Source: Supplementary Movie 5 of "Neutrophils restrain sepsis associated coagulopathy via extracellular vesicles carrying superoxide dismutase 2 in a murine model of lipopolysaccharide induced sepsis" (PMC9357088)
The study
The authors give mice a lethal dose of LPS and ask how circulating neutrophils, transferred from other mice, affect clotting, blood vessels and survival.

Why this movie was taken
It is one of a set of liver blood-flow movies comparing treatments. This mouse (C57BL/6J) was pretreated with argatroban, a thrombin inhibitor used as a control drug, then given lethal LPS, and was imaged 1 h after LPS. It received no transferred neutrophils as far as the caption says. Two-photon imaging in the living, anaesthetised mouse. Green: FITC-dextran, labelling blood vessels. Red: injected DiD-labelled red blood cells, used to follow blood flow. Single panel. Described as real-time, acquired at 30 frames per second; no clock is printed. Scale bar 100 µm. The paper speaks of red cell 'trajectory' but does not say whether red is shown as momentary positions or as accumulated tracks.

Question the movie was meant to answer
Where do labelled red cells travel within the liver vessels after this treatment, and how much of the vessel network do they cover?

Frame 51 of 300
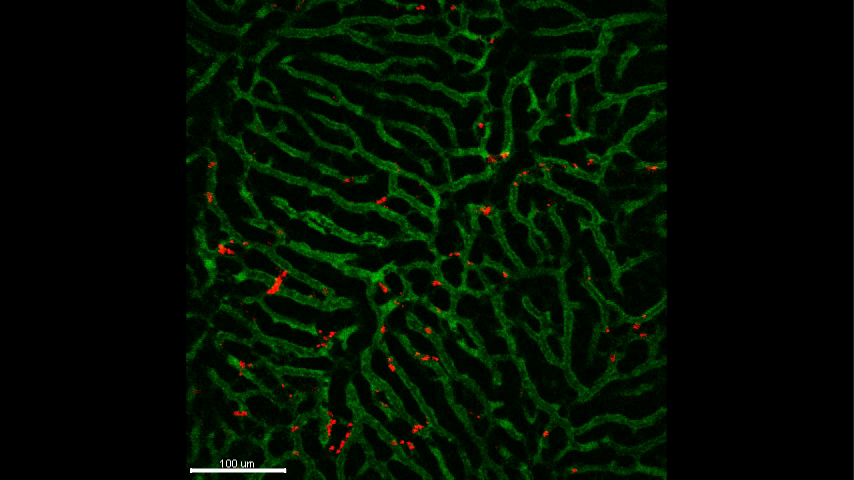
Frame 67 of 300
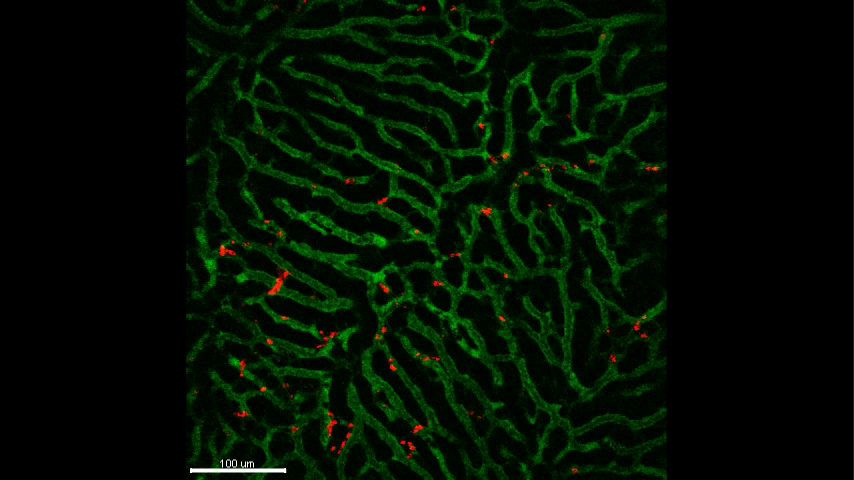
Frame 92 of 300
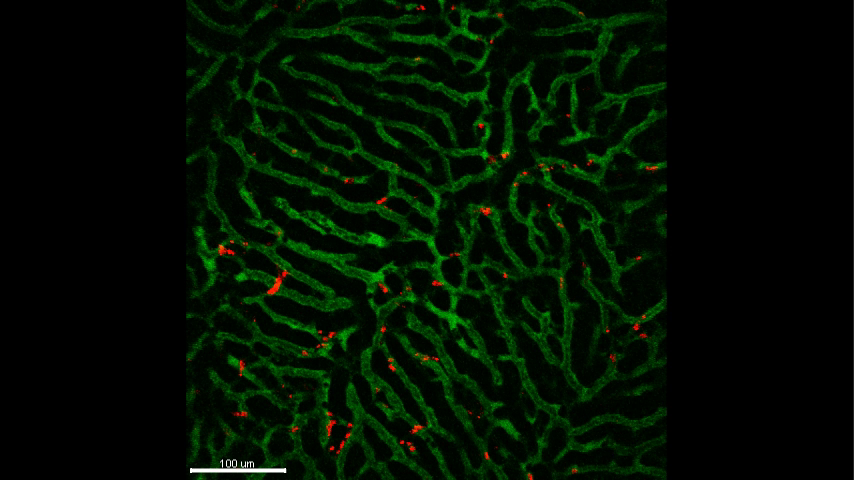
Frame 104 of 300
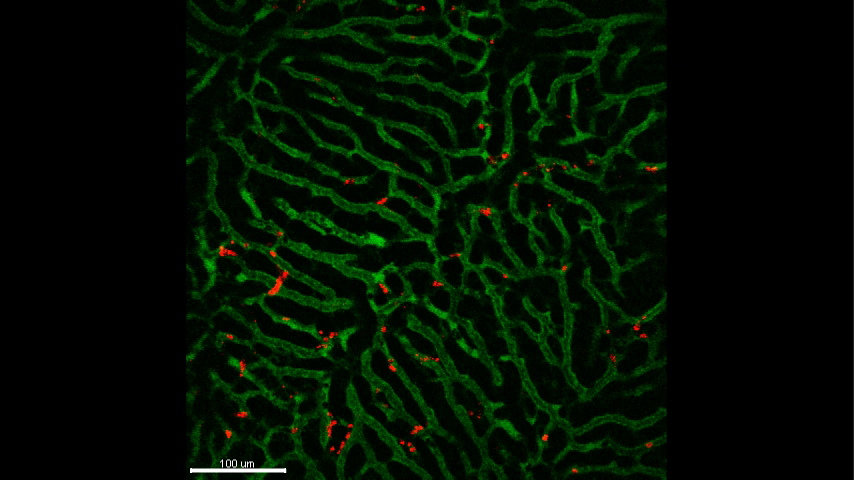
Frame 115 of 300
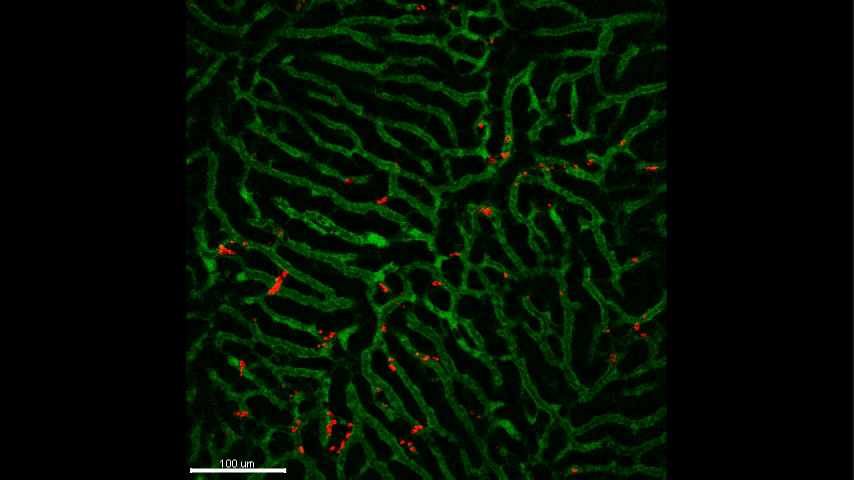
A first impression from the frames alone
A sinusoid stalls abruptly as a held cell leaves, then admits plasma but no red cells. Seen: the FITC-dextran is even before about frame 48. A dark body in the upper limb then leaves, and cell-sized gaps appear within a few frames. The gaps creep outward in fixed order while cell-free plasma lengthens behind them to over 30 µm, and one dark spot never moves. Parallel sinusoids keep fast traffic. Known: thrombin is inhibited in this mouse, and contractile narrowing at sinusoid inlets has been described in liver. Inference: the inlet became a sieve, through a lodged cell or through endothelial or stellate-cell constriction, giving a non-fibrin perfusion defect that argatroban would not prevent. That the released cell caused the stall is only a coincidence in time.

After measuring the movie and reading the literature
A liver capillary stalls after a cell leaves
In a mouse given LPS and a thrombin blocker, fast flow in one liver capillary dropped to a slow creep within about two movie frames of a held, unlabelled cell being swept downstream; a similar sequence in one capillary of the PBS control suggests ordinary plugging by a blood cell, but the plug itself was never seen in the treated mouse.

The cause of this stall could not be tested: there is no leukocyte, platelet or fibrin label, no z-stack, and the outlet is out of plane. What follows separates the event, which is clear, from its mechanism, which is inferred.

In this mouse, given LPS and argatroban, one forked sinusoid left of the central junction changes from fast to near-still flow within about two movie frames. A dark cell-sized body leaves outward over frames 45-48, and from frames 49-50 gaps creep away from the junction and slow. Bright plasma at the junction end lengthens from 6 to 36 px, about 1 um each. Labelled red cells appear in 9 of 47 frames before and 0 of 144 after. An upper neighbour changes little (0.30 to 0.25 per frame), but two lower vessels fall two- to three-fold, so a wider flow change is not excluded.

Cells in this part of the lobule move away from the junction, so the thin link is the inlet and the body left downstream. The link shows no step at onset: 6.5 px on both sides, with tracer rising. But that test had no positive control, earlier values range from 6.5 to 9.2 px, and half-maximum width falls later. Constriction is therefore not favoured, not disproved.

The PBS control has a similar event. A body is held, leaves at about frame 107, the limb stalls one to two frames later, and a dark region sits further down with bright plasma behind it. I did not track the body into that region. Counting clearly followed exits, 2 of 3 preceded a stall; the lower-limb body in Movie 5 left at frame 15-16 without one. The LPS + neutrophil stall had no identified held cell. Downstream re-lodging with plasma skimming remains the best single reading, at about 45%, ahead of an inlet plug at about 22%.

A PBS example shows that LPS and argatroban are not required for this kind of event. It says nothing about rates: one field per treatment, selected vessels.

The paper quantifies red-cell trajectory area and attributes defects to microthrombi; the parts I read and Fig. 2 describe no single stall. The closing stills look cumulative, and this vessel is 98% red in the later ones, so for this vessel such a measure would miss the stall. Live frames are probably subsampled, so seconds are uncertain.

Stalling with leukocyte plugging and plasma flow is described in brain. A liver precedent is recalled but not found. This is a new case of a known kind.

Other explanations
(1) New cell or other plug at the inlet, acting as a sieve: ~22%. For: tracer enters, red cells do not. Against: no step in link width or tracer at frame 48; an out-of-plane plug is not excluded.
(2) Endothelial or stellate-cell narrowing of the inlet: ~10%. For: half-maximum link width falls late, 7.0 to 4.8 px. Against: fixed-threshold width 6.5 px on both sides of onset, tracer rises, onset within two frames. The width test has no positive control, and pre-stall values vary by 2-3 px, so a small narrowing would be missed.
(3) Pressure rebalancing in the network, no plug: ~15%. For: red-cell counts in two lower neighbours fell after frame 48 (8 in 47 to 9 in 144; 7 in 47 to 11 in 144); drift decays gradually. Against: abrupt onset confined to this vessel in the texture map.
(4) Fibrin or platelet plug: ~5%; argatroban given, no clot label, cannot be tested.
(5) Focus, drift or display artefact: ~3%; frame differences are flat through frame 48 and neighbouring structures stay fixed.

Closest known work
Nearest opened: PMC13681361 (review) defines capillary stalling as focal, reversible loss of red-cell transit with neighbours perfused, including leukocyte plugging and plasma flow with trapped red cells. Same: the pattern. Different: brain. Left as new: one liver example with frame-by-frame timing, and a cumulative still that scores it as red.
PMC8962364 (opened): leukocyte-linked stalls after pericyte loss, brain. PMC1550823 (opened): rat CLP liver, platelet and leukocyte adherence and mean sinusoidal red-cell velocity; no single-vessel stall in the passages read. PMC9357088 (source, opened): same movies, perfusion area only. PMC12340613 (search abstract only): brief capillary stalls and hypoxia, cortex. From memory, not found by search: MacPhee, Schmidt and Groom, intermittent flow in liver sinusoids with leukocyte plugging; if recalled correctly, the direct precedent.

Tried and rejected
First texture map tracked static brightness; not used. Lag-4 map: 0.8-4.4% of vessel area above 0.35 in all four movies, no clear treatment order, one field each. Comparing drift speed by position to separate inlet from outlet block: search range too small, inconclusive. Link and shaft width: no positive control, noise 2-3 px in the link. Real time: the first still holds 5-7 times the red area or peaks of the 11 live frames it matches, and bead spacing of ~8 px is shorter than the ~32 px live displacement, so live frames are probably subsampled; factor unsettled, and nominal 4.8 s is likely too short. A second Movie 5 vessel fills with bright tracer at frames ~108-118 without visible gaps, and a second PBS vessel shows dark bodies shifting near frame 150 followed by slow tracks; neither was followed far enough to count.

